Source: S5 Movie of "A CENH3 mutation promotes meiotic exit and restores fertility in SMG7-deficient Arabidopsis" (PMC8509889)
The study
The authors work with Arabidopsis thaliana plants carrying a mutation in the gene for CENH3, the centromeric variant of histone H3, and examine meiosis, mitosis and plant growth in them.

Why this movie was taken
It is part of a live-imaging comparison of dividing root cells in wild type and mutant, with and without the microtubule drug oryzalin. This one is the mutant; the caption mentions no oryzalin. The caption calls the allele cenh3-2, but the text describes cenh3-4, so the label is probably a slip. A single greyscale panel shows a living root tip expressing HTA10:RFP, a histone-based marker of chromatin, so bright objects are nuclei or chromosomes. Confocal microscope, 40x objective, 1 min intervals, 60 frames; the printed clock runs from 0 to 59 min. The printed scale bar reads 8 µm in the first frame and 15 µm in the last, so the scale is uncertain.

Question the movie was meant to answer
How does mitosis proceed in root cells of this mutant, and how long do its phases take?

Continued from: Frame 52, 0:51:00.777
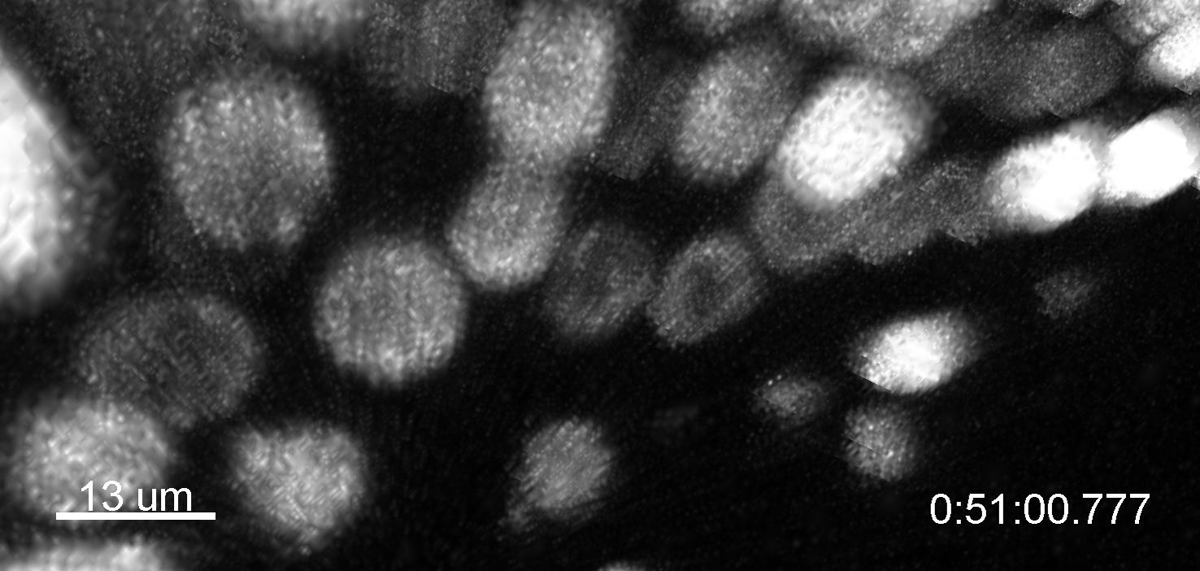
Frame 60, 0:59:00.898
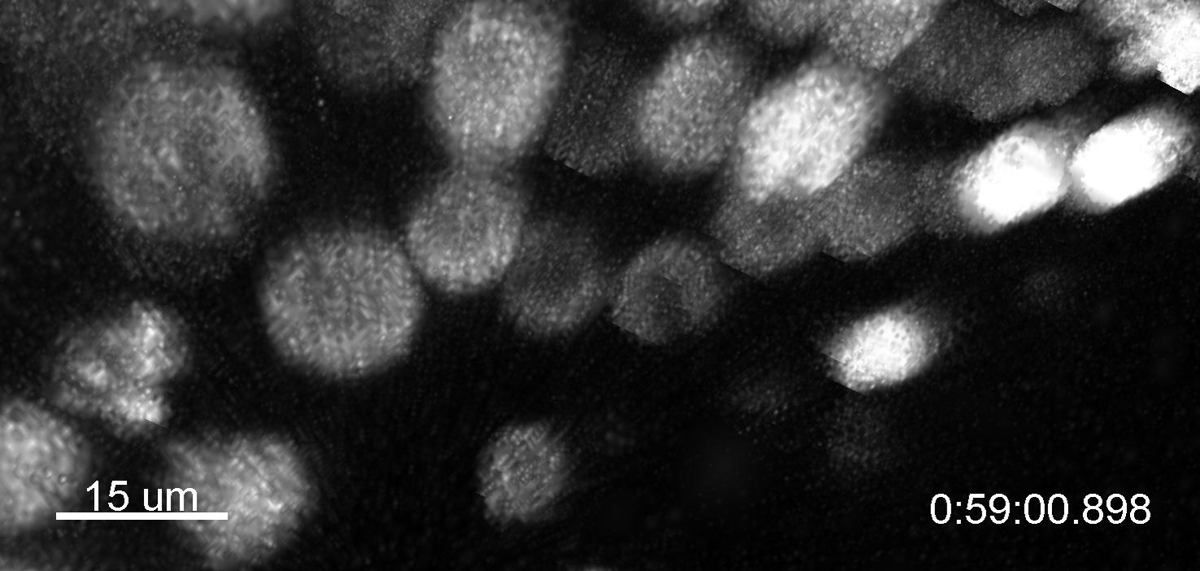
A second meristem cell enters mitosis just as the movie ends. It lies beyond the mottled nucleus from the two daughters. Its large nucleus is dim and rounded through 55 min, then shows patchier chromatin at 56 min while still full-sized. At 57 min the HTA10:RFP has drawn into a smaller mass of bright clumps, by 58 min this is smaller still and deeply notched, and at 59 min it is ragged. The envelope probably broke down between 56 and 57 min, putting this cell in prometaphase with no plate yet, so its wait for anaphase cannot be measured. The abrupt collapse resembles the first cell's, though focus may add to the brightening.

The first cell's daughters stay separate and interphase-like, each with a dimmer centre, clearer in the one nearer the outer file, so the exit looks complete. The mottled nucleus never divides, favouring interphase.

A small body, presumably the possible micronucleus, appears on the opposite side of its round neighbour at 55–56 min, detaches by 58 min and is lost by 59 min. Cytoplasmic streaming could carry it, but its origin is unresolved. One completed division shows that mutant kinetochores can work, and hints at slowness without proving it.

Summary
Dividing root cells condense chromatin, release chromosomes when the nuclear envelope breaks down, align them through CENH3-based kinetochores, then separate sisters and rebuild nuclei. HTA10:RFP shows the chromatin; envelope, spindle and new wall are inferred.

One cell completed this sequence. Its chromatin was patchy along the nuclear rim from about 4 min, probably prophase, then collapsed into a lumpy ring between 13 and 14 min, the likely time of envelope breakdown. Chromosomes gathered into a bar by 19–20 min, but the plate stayed lumpy and was most compact only at 28 min. The mass spread at 30–31 min, one clump sat apart near the equator at 32 min, and a gap parted two sets by 34 min. Smooth oval daughters at 37 min rounded by 45 min, and both showed a dimmer centre, probably a nucleolus. A second cell reached prometaphase at 57–59 min. Most other visible nuclei, including the mottled one, stayed interphase-like.

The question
The movie answers this partly. Mitosis can finish in this mutant, with two similar daughters and no persistent bridge or laggard. In this cell, envelope breakdown to anaphase took roughly 16–18 min, anaphase separation about 3–4 min, and nuclear recovery about 11–15 min after anaphase onset. In the wild-type movie, two cells went from breakdown to anaphase onset in about 10–12 min, and from a broadened plate to a clear gap in about one minute; nuclear recovery took a similar time in the one cell followed. The mutant's extra time therefore lies between breakdown and separation, as expected if kinetochores with less CENH3 attach slowly. The cenh3-4 allele is known to reduce CENH3 and to prolong checkpoint-protein association with centromeres in meiosis (PMC11023694). One mutant and two wild-type cells cannot establish a delay; cell type, focus and light stress may differ. Prophase length is uncertain, and the second cell supplies only an entry. Loss of one chromosome could go unnoticed.

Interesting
1. A small HTA10:RFP body shifts around a round nucleus through most of the movie and appears on its opposite side at 55–58 min. It could be a micronucleus from earlier missegregation, carried by cytoplasmic streaming; part of an out-of-focus nucleus remains possible. Confidence is low to moderate. Three-dimensional imaging with membrane and centromere markers, and micronucleus counts in both genotypes, would test this.

2. The plate keeps side lumps for several minutes, then tidies before anaphase. Weak kinetochores may need repeated attachment attempts while the checkpoint waits. I am confident of the uneven shape, but not of its cause: long arms or a tilted plate would look similar, and a wild-type cell also had a clump off its plate, which joined within about four minutes. Tagged CENH3, tubulin and a checkpoint protein, followed in many cells of both genotypes, would separate these.

3. Anaphase opened raggedly, with a clump near the equator at 32 min and touching sets at 33 min, where wild-type sets parted cleanly. Weak kinetochores may pull some sisters late, but a spindle tilted to the view could blur the gap. Confidence is low. Centromere-tagged, z-resolved imaging of anaphase in many cells would test this.

